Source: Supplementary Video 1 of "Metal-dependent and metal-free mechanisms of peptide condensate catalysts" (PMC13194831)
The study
The authors design short histidine-containing peptides of opposite charge that form micron-sized condensates (droplets) in water by liquid-liquid phase separation, with or without zinc ions. They test how these droplets speed up hydrolysis of an ester, and how zinc concentration affects the droplets' physical properties. There are no cells.

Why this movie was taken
To observe the material behaviour of droplets made from R2H (positively charged) and E2H (negatively charged), each carrying two histidines, at 0.5 mM each with 0.20 mM ZnCl2, the lowest of three zinc concentrations filmed. Buffer is 10 mM Tris, pH 7.5, with 2.8% acetonitrile, in a Pluronic-coated well, after about 30 min incubation. Taken on a confocal microscope (40x objective); single grey panel that looks like transmitted light, with no fluorescent marker stated for this movie. Red arrows were added by the authors at fixed positions; their meaning is not stated. Scale bar 5 µm. 26 frames; the real interval is not given and no clock is printed. Single experiment.

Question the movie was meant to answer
How do the droplets behave over time, alone and when near each other?

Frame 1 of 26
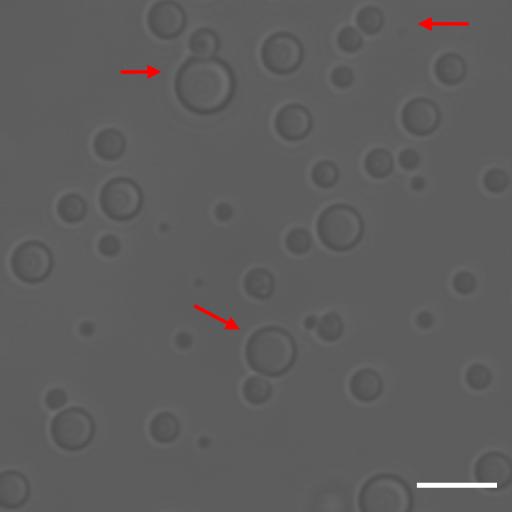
R2H and E2H, two short peptides of opposite charge, have separated from the buffer into peptide-rich droplets, held together mainly by many weak, reversible charge attractions. At pH 7.5 most histidine side chains are probably neutral, so their imidazoles can bind zinc and link peptides together; the same groups could take part in ester hydrolysis, though no reaction is followed here. At this lowest zinc level there is one zinc per ten histidines overall (0.20 mM against 2 mM). Crosslinks may therefore be sparse, although the zinc level inside the droplets is unknown. The test is whether touching droplets flow together and round up, as liquids do, or stay stuck like a gel.

After about 30 minutes the condensates are already mature: separate, mostly round droplets from roughly 0.6 to 4 µm across, which points to surface tension shaping a fluid, although roundness alone does not prove it. Their contrast comes from refractive index, not a label. Several neighbours touch, including a small droplet against the large one by the upper-left arrow and another below the large one by the lower arrow. These pairs keep distinct outlines, so fusion has not been shown; some may simply overlap at different heights. A blurred droplet near the lower edge lies out of focus, probably still suspended above or below the rest.

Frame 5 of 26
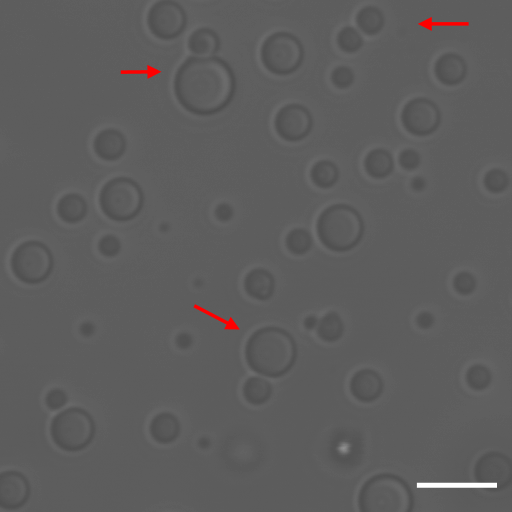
Two populations now separate: droplets still carried in the buffer, and droplets held in place, probably on the well floor. Two out-of-focus droplets drift the same way over several micrometres, and the brighter covers about 8 µm in three frames. Their shared direction suggests slow flow in the well more than diffusion alone. The brighter one's centre tightens as it travels, so it is changing height, probably sinking toward the in-focus layer because peptide-rich droplets are denser than buffer. It passes near settled droplets without visibly joining any.

The settled droplets barely shift, which suggests weak adhesion despite the Pluronic, plus slower flow near the floor. The touching pairs keep their outlines, and an oval droplet beside a tiny neighbour does not round up. Slow, viscous relaxation, surface pinning or overlap could each explain this.

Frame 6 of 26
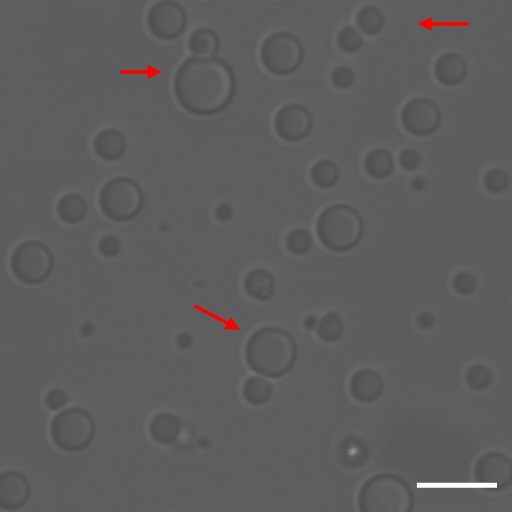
The brighter suspended droplet is nearly down: its dark rim tightens and sharpens while its centre stays bright, so it is closer to the settled layer but not yet level with it. It shifts only about 0.6 µm, after roughly 8 µm over three earlier frames, as expected if it has entered slow fluid near the floor, where drag also rises. Its small step could be ordinary thermal jitter.

The fainter droplet, if the match is right, travels about 3.5 µm the opposite way, so it is probably still higher, in faster flow. It now overlaps the edge of a settled droplet near the lower-left, between that droplet and a tiny neighbour. The settled droplet keeps its round outline, so this is more likely passage at another height than contact or fusion.

Elsewhere, touching pairs and the oval droplet are unchanged, so the movie still shows no coalescence and leaves fluidity untested.

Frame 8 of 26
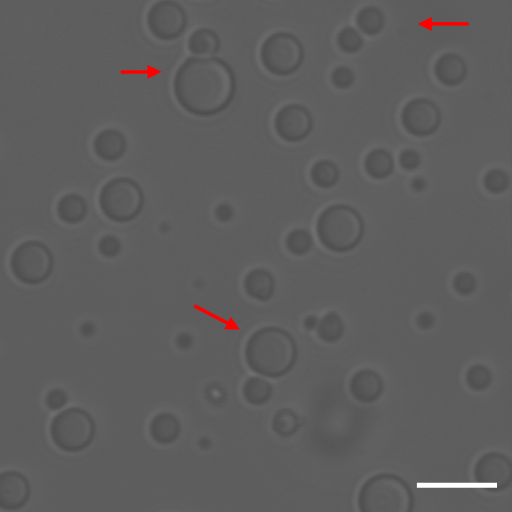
The two mobile droplets wander sideways while they go on sinking toward the settled layer. The bright-centred one travels about 3.5 µm to the edge of a settled droplet, then about 4.4 µm away in another direction, and its intense centre gives way to a pale patch inside a sharp rim almost like those of its neighbours. Sideways motion therefore continues even close to the floor. Over the last step the fainter droplet moves about 3.6 µm the opposite way, having tightened from a diffuse blur to a small ring with a bright centre. A third, very blurred droplet drifts steadily leftward, probably much higher. Such mixed directions weaken a single shared flow and favour thermal diffusion, perhaps with some drift; frame-to-frame identities are probable, not certain.

The settled droplet keeps its size and round outline after this encounter. If they touched, neither fused nor stuck; more likely they passed at different heights, so this does not show resistance to coalescence.

Settled droplets of similar size stay put while free ones cover several micrometres, strengthening the case for adhesion to the floor. That would keep their near neighbours from colliding, and touching pairs remain separate.

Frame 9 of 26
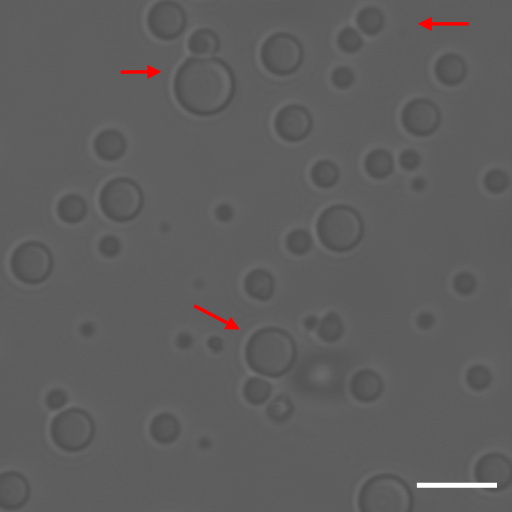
All three free droplets move the same way over this interval, so slow flow in the buffer probably adds to thermal wandering, though one shared step is weak evidence. If the matches are right, the smallest and the most blurred droplets each travel about 3 µm, while the ring-like one moves only about 1 µm. That difference could reflect height, drag near the floor or chance.

The droplets are also changing height. The smallest loses its bright centre and becomes compact and dark, so it has probably come level with the settled layer, about 2 µm from a similar settled droplet. The blurred one tightens but stays out of focus.

The ring-like droplet now lies against, or overlaps, the settled droplet beneath the large arrowed one. Both outlines persist, so this is an approach, not fusion. A small bump on its side is no longer evident; merging, rotation or overlap cannot be separated. The settled pairs are unchanged.

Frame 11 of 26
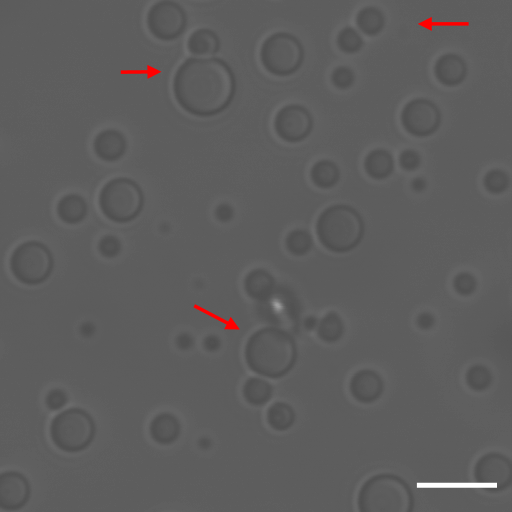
Two suspended droplets now join the settled layer. The ring-like droplet barely moves sideways (about 0.5 µm), while its bright centre gives way to a compact dark disc like its neighbours, as expected if it sinks into their plane. It ends just beside the settled droplet it had approached, with both outlines intact, so that approach has not led to fusion. The smallest newcomer shifts only about 0.2 µm, mostly in the first step, then stays put. Adhesion or high drag near the floor could hold both; neither is proven.

The most blurred droplet, if correctly matched, travels about 5 µm and its centre sharpens, so it is probably nearing the layer too. It crosses the tiny droplet beside the oval one, whose outline stays visible and which keeps its place, favouring passage at another height. It now overlaps the gap above the lower arrowed droplet. No coalescence is visible, and the settled pairs are unchanged.

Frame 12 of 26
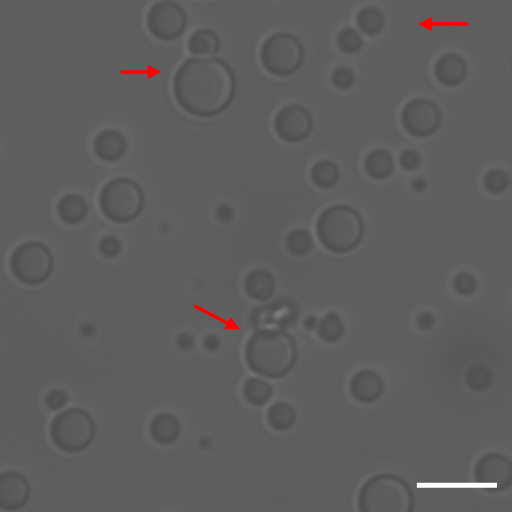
The most blurred droplet now comes down close to the lower arrowed droplet, probably slowing as it nears the settled layer. It shifts only about 0.6 µm, after roughly 5 µm over the previous interval, and its broad halo tightens into a darker, irregular outline against the large droplet's upper edge. Two bright streaks replace its single bright centre. It may therefore be a pair of droplets travelling together, or one droplet refracting light across its neighbour's edge. The large droplet keeps its size and round shape, so this is a candidate contact, with no fusion yet. If they touch, the next frames could give the first real test of whether these condensates flow together.

The two recent arrivals stay in place, supporting capture or strong drag near the floor. A broad, faint shadow now covers the settled droplets at the lower right and dims one of them, probably another droplet far out of focus, so the suspended supply is not exhausted.

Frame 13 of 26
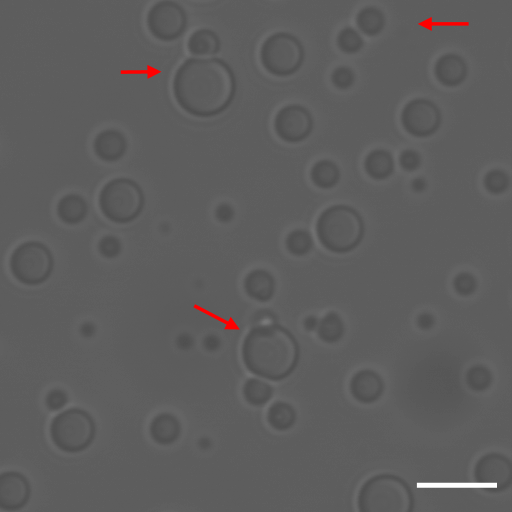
The condensates now show liquid behaviour: the lower arrowed droplet has very probably absorbed the newcomer, the first likely coalescence in this movie. The newcomer's larger part is gone, and the big droplet widens from about 3.2 to 3.6 µm while its settled neighbours keep their size. That is roughly a third more volume, about what a droplet slightly over 2 µm would add, so fusion fits better than departure or a focus change. Apart from one flattened side facing the small neighbour below, it is already nearly round, so surface tension relaxed it within one frame interval and any zinc crosslinks here must rearrange on that timescale. The neck itself was not captured.

A small bright-centred body remains at the upper edge, favouring my earlier idea of a pair, one partner not yet merged.

The enlarged droplet presses closer to the small neighbour below, and the flattening between them deepens, yet both outlines persist. Touching pairs therefore may stay apart because of surface pinning, slow film drainage or a height difference, rather than because the material is solid. The out-of-focus shadow drifts about 2.5 µm.

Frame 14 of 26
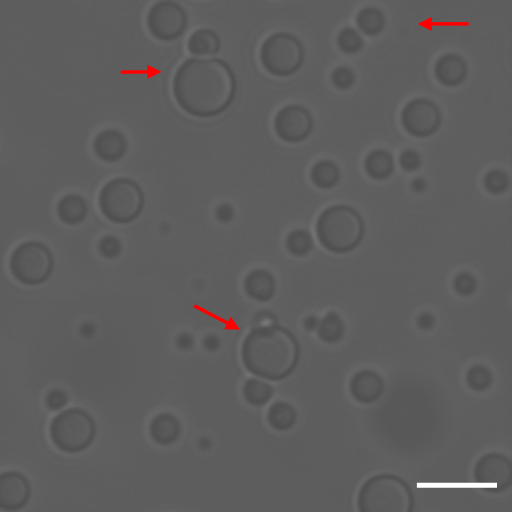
The merged droplet under the lower arrow has settled into its new size: it stays near 3.6 µm wide with no further visible rounding. That persistence supports coalescence over a brief focus change, and suggests most shape relaxation was over by the previous frame. Its lower side still looks slightly flattened beside the small neighbour, so "nearly round" is as far as I would go. A thin buffer film or pinning to the floor could keep the two apart, although overlapping optical fringes can also make an edge look flat.

The small body on its upper edge remains distinct, its bright centre a little dimmer, probably from a slight height change. Contact alone therefore does not guarantee prompt fusion, if the two really touch.

The far out-of-focus droplet drifts about 3 µm past the settled ones, which hold still. It remains very blurred, so it has not clearly begun joining their layer.

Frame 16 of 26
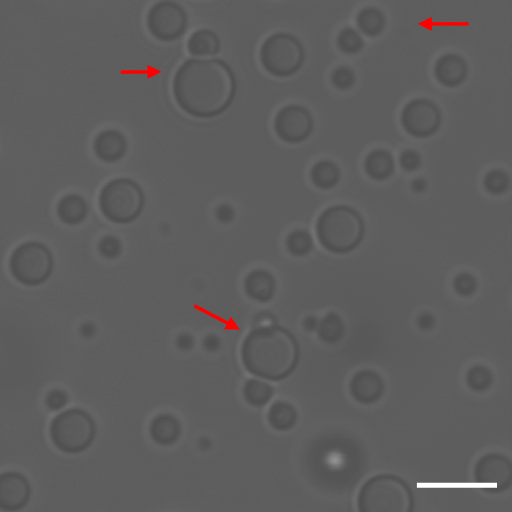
A fresh droplet is descending toward the settled layer, so the buffer is still supplying partners for contact and fusion. The far out-of-focus droplet near the lower right gains a bright centre as its shadow tightens. Two earlier arrivals also had bright centres before becoming compact dark discs level with their neighbours. The peptide-rich droplet probably has a higher refractive index than buffer and focuses light like a small lens, so this pattern reports its height, not its chemistry. It drifts about 1 µm, then about 4.6 µm, so it has not been captured. Another faint shadow, beside the small cluster right of the merged droplet, may be a second droplet moving the same general way, consistent with slow flow.

The merged droplet stays near 3.6 µm wide, while the body on its upper edge remains unmerged four frames after arriving. If they touch, something at their interface, such as a buffer film or pinning, probably delays fusion, since the earlier merger rounded within one interval; they may instead lie at different heights.

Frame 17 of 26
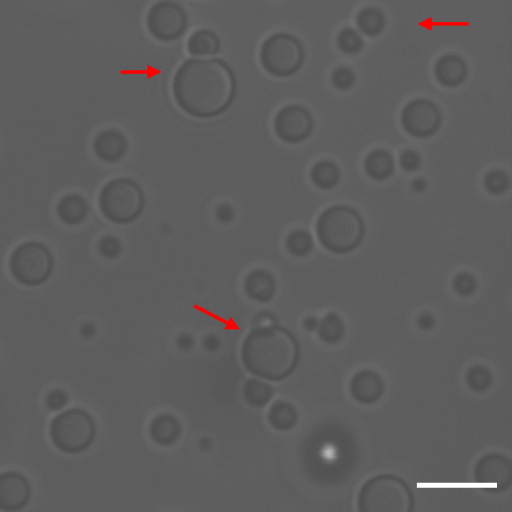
The descending droplet is still dropping toward the settled layer but is now barely moving sideways. Its bright centre becomes smaller and more intense and its dark halo contracts, as expected if the settled plane is approaching the spot where this lens-like droplet focuses light. It shifts only about 0.6 µm, after roughly 4.6 µm in the earlier step. Greater drag near the floor could explain the slowdown, but one short step could also be chance, as an earlier droplet showed by slowing and then wandering off. It remains clear of its settled neighbours, so no new contact is being tested.

The faint shadow right of the merged droplet is gone, and another now lies to its lower left. This is probably one droplet that crossed about 8 µm in a single interval, because the shadow had already moved some 6-7 µm the same general way in the step before. Such long, repeated steps suggest faster flow higher up in the well.

The merged droplet keeps its size, and the body on its upper edge is still separate. The touching pairs also persist, so delayed fusion or a height difference remain open explanations.

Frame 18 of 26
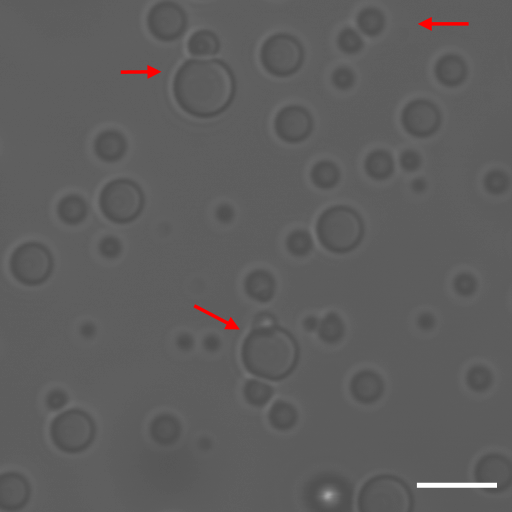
The descending droplet has not been captured: it slides about 2.7 µm toward the large settled droplet at the lower edge, so last note's slowdown was chance or a brief pause rather than a lasting grip by drag near the floor. It is probably still sinking, because its bright centre dims and its halo tightens somewhat, the direction earlier arrivals followed before becoming compact dark discs. A narrow gap still separates it from the large droplet, making this a possible contact rather than a fusion.

A far out-of-focus shadow, if it is the one seen last frame, travels about 6 µm toward the lower left. Both free droplets share a downward component in the view, so slow flow may be carrying them, faster higher up, with thermal motion added.

The merged droplet and its unmerged upper partner keep their outlines, as do the settled pairs. The one likely coalescence still stands alone, and what delays the others remains unresolved.

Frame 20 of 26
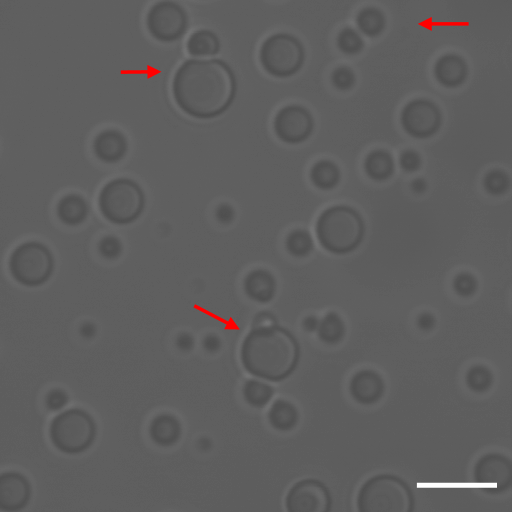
The descending droplet has very probably reached the settled layer without fusing. Its bright focusing spot is replaced by a sharp rim about 2.7 µm across, like those of its larger neighbours. This supports the reading that the bright centre reported height, although a different droplet entering across the lower edge cannot be excluded. It shifts about 1.5 µm or more, then only about 0.6 µm, so it is slowing but not yet shown to be captured. The gap to the large settled droplet widens to about 1.6 µm, so last note's possible contact did not happen.

Inside the newcomer, an off-centre disc is edged by a bright crescent. Settled droplets across the field are brighter on that same side, and the ring-like arrival showed a similar disc just before it came level, so this is most likely refraction of slightly slanted light by a droplet still a little high. A stacked smaller droplet or trapped fluid is not needed to explain it.

The earlier far shadow leaves the view and another appears right of the central large droplet, so some condensate remains suspended. The merged droplet, its upper partner and the settled pairs hold their outlines; what delays fusion is still unresolved.

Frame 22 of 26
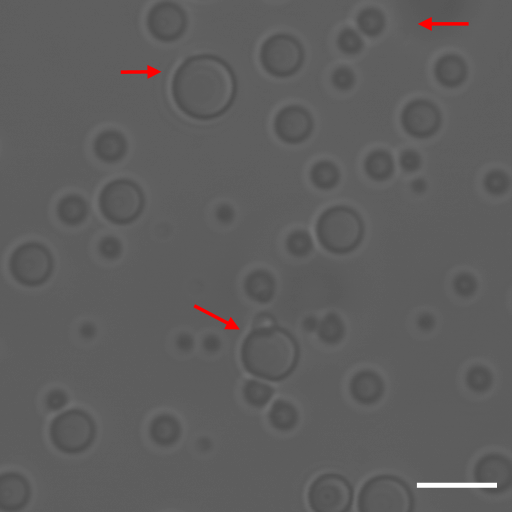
The condensates coalesce again, and this time the partner had been in place since the first frame. Between frames 21 and 22 the upper-left arrowed droplet very probably absorbs its small neighbour. The roughly 2 µm partner vanishes, the large droplet widens from about 3.9 to 4.05 µm, close to the increase expected if its volume was conserved, and its flattened top becomes round. The neck is not captured, so fusion and rounding took no more than one interval.

Long delay followed by fast relaxation points to a slow step before fusion, probably drainage or rupture of a buffer film, or release from pinning, rather than solid-like material. Sparse zinc crosslinks may rearrange quickly, but only a zinc comparison could test that. The large droplet's centre barely shifts, consistent with floor adhesion.

The newcomer at the lower edge is not captured: it wanders back to within about 0.3 µm of the large settled droplet, its inner disc moving with it. Other touching pairs remain separate.

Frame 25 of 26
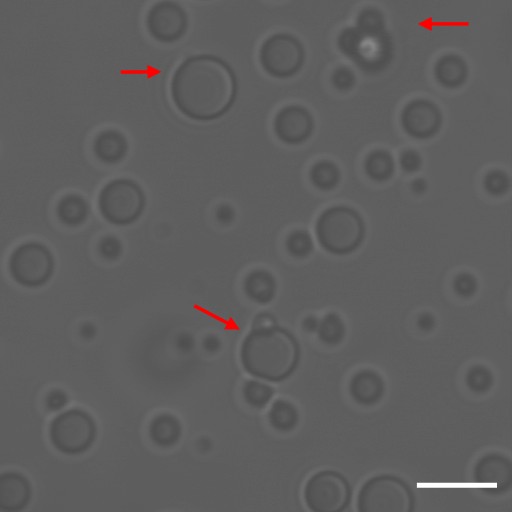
A third possible fusion is being set up: a free droplet has come down against two small settled ones beside the upper-right arrow. It first appears as a faint shadow near the top edge, drifts about 1.5-2.5 µm per frame, and gains a bright centre inside a tightening dark rim, as earlier arrivals did while sinking. It now touches or overlaps both neighbours, whose outlines are still visible, though partly covered. Its persistent bright centre suggests it sits slightly above their plane, so this is an approach, not coalescence.

The upper-left merged droplet stays round and about 4 µm wide, which supports true fusion over a focus change. The lower-edge newcomer shifts only about 0.2 µm and its gap to the large neighbour widens to roughly 0.5 µm, so drag or weak adhesion may be slowing it. Another far droplet drifts past the left side of the lower arrowed droplet. Its upper partner and the other touching pairs have not fused, so fusion remains occasional despite fast relaxation.

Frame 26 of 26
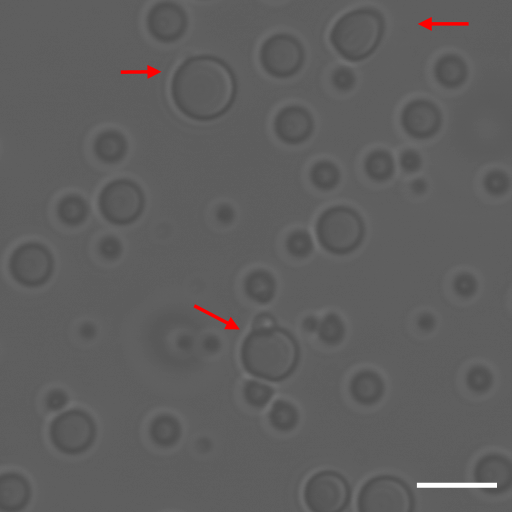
The condensates coalesce a third time, and this event catches a merged droplet before it has become round. The descending droplet and the two small settled ones beside the upper-right arrow very probably flow into one body, because all internal boundaries and the bright centre are replaced by one continuous rim, about 3.7 by 2.9 µm. The newcomer probably bridged the settled pair, although the order of merging was not captured.

The new droplet is elongated along the line that joined the settled pair, with blunt corners near their former positions. It may still be relaxing under surface tension, or their old adhesion patches on the floor may be pinning its edge. The movie ends here, so these cannot be separated, and rounding within one interval is not universal.

Each arrow now lies near a likely fusion, which is probably what the arrows mark. Other touching pairs stay separate, so at this zinc level the material flows, but fusion still waits on contact and a slow interfacial step.

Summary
R2H and E2H, oppositely charged peptides, separate into peptide-rich droplets, probably held together by reversible charge attractions and some zinc-histidine links. Times are frame numbers, because the interval is unknown. At frame 1 most droplets are already round and barely move, probably adhering to the well floor. Others wander through the buffer, carried by thermal motion and perhaps slow flow. Some sink into the settled layer, such as the two that arrive by frame 11.

Three fusions are very likely, one near each arrow. The lower arrowed droplet absorbs a newcomer between frames 12 and 13, growing from about 3.2 to 3.6 µm, a third more volume. The upper-left one absorbs its long-standing neighbour between frames 21 and 22, growing from about 3.95 to 4.1 µm and becoming rounder. Between frames 25 and 26, a newcomer and two small settled droplets join into one elongated body. Many close pairs never fuse, so settling brings partners together, but something at the interface probably delays merging.

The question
The movie answers it partly. Alone, settled droplets keep their places and nearly constant shapes, while suspended ones drift and change height. Near each other, some stay apart throughout, and some fuse. Frames 12-13, 21-22 and 25-26 show the fusions, and matched growth supports the first two. Together they favour a liquid material.

No neck was captured and the interval is unknown, so viscosity and relaxation time cannot be measured. The last merged droplet is still elongated at frame 26, so slow relaxation or pinning remains open. In the companion movies with more zinc, merging droplets keep necks or bulges for about 2-4 frames at 0.33 mM and for ten frames or more at 0.67 mM. That fits slower relaxation as zinc rises, but only if the intervals match, and droplet sizes differ.

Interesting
1. Close neighbours flatten against each other without fusing. Below the lower arrowed droplet, the facing edge is slightly flat from the start, flattens further as that droplet grows between frames 12 and 13, then changes little to frame 26. A persistent buffer film between deformable droplets could explain this. Confidence is moderate, because overlapping fringes can mimic flattening. Two-colour labelled droplets, confocal stacks and varied salt would test it.

2. The upper-left fusion leaves the large droplet anchored. Its centre moves less than 0.1 µm between frames 21 and 22, although the pair's common centre of mass lay about 0.3 µm toward the small partner. Adhesion of the larger droplet to the floor probably drew the smaller one's material in. Confidence is moderate, with a single event. Fusions on stronger passivation, or away from the floor, would test it.

3. The two tiniest droplets fade between frames 1 and 26, which could suggest peptide passing from small to large droplets (Ostwald ripening). Confidence in ripening is very low. The fading spots broaden, droplets only slightly larger do not shrink, and settled droplets across the field look 1-4% wider with darker interiors, so a slow focus drift fits better. Focus-locked, labelled stacks could measure volumes.

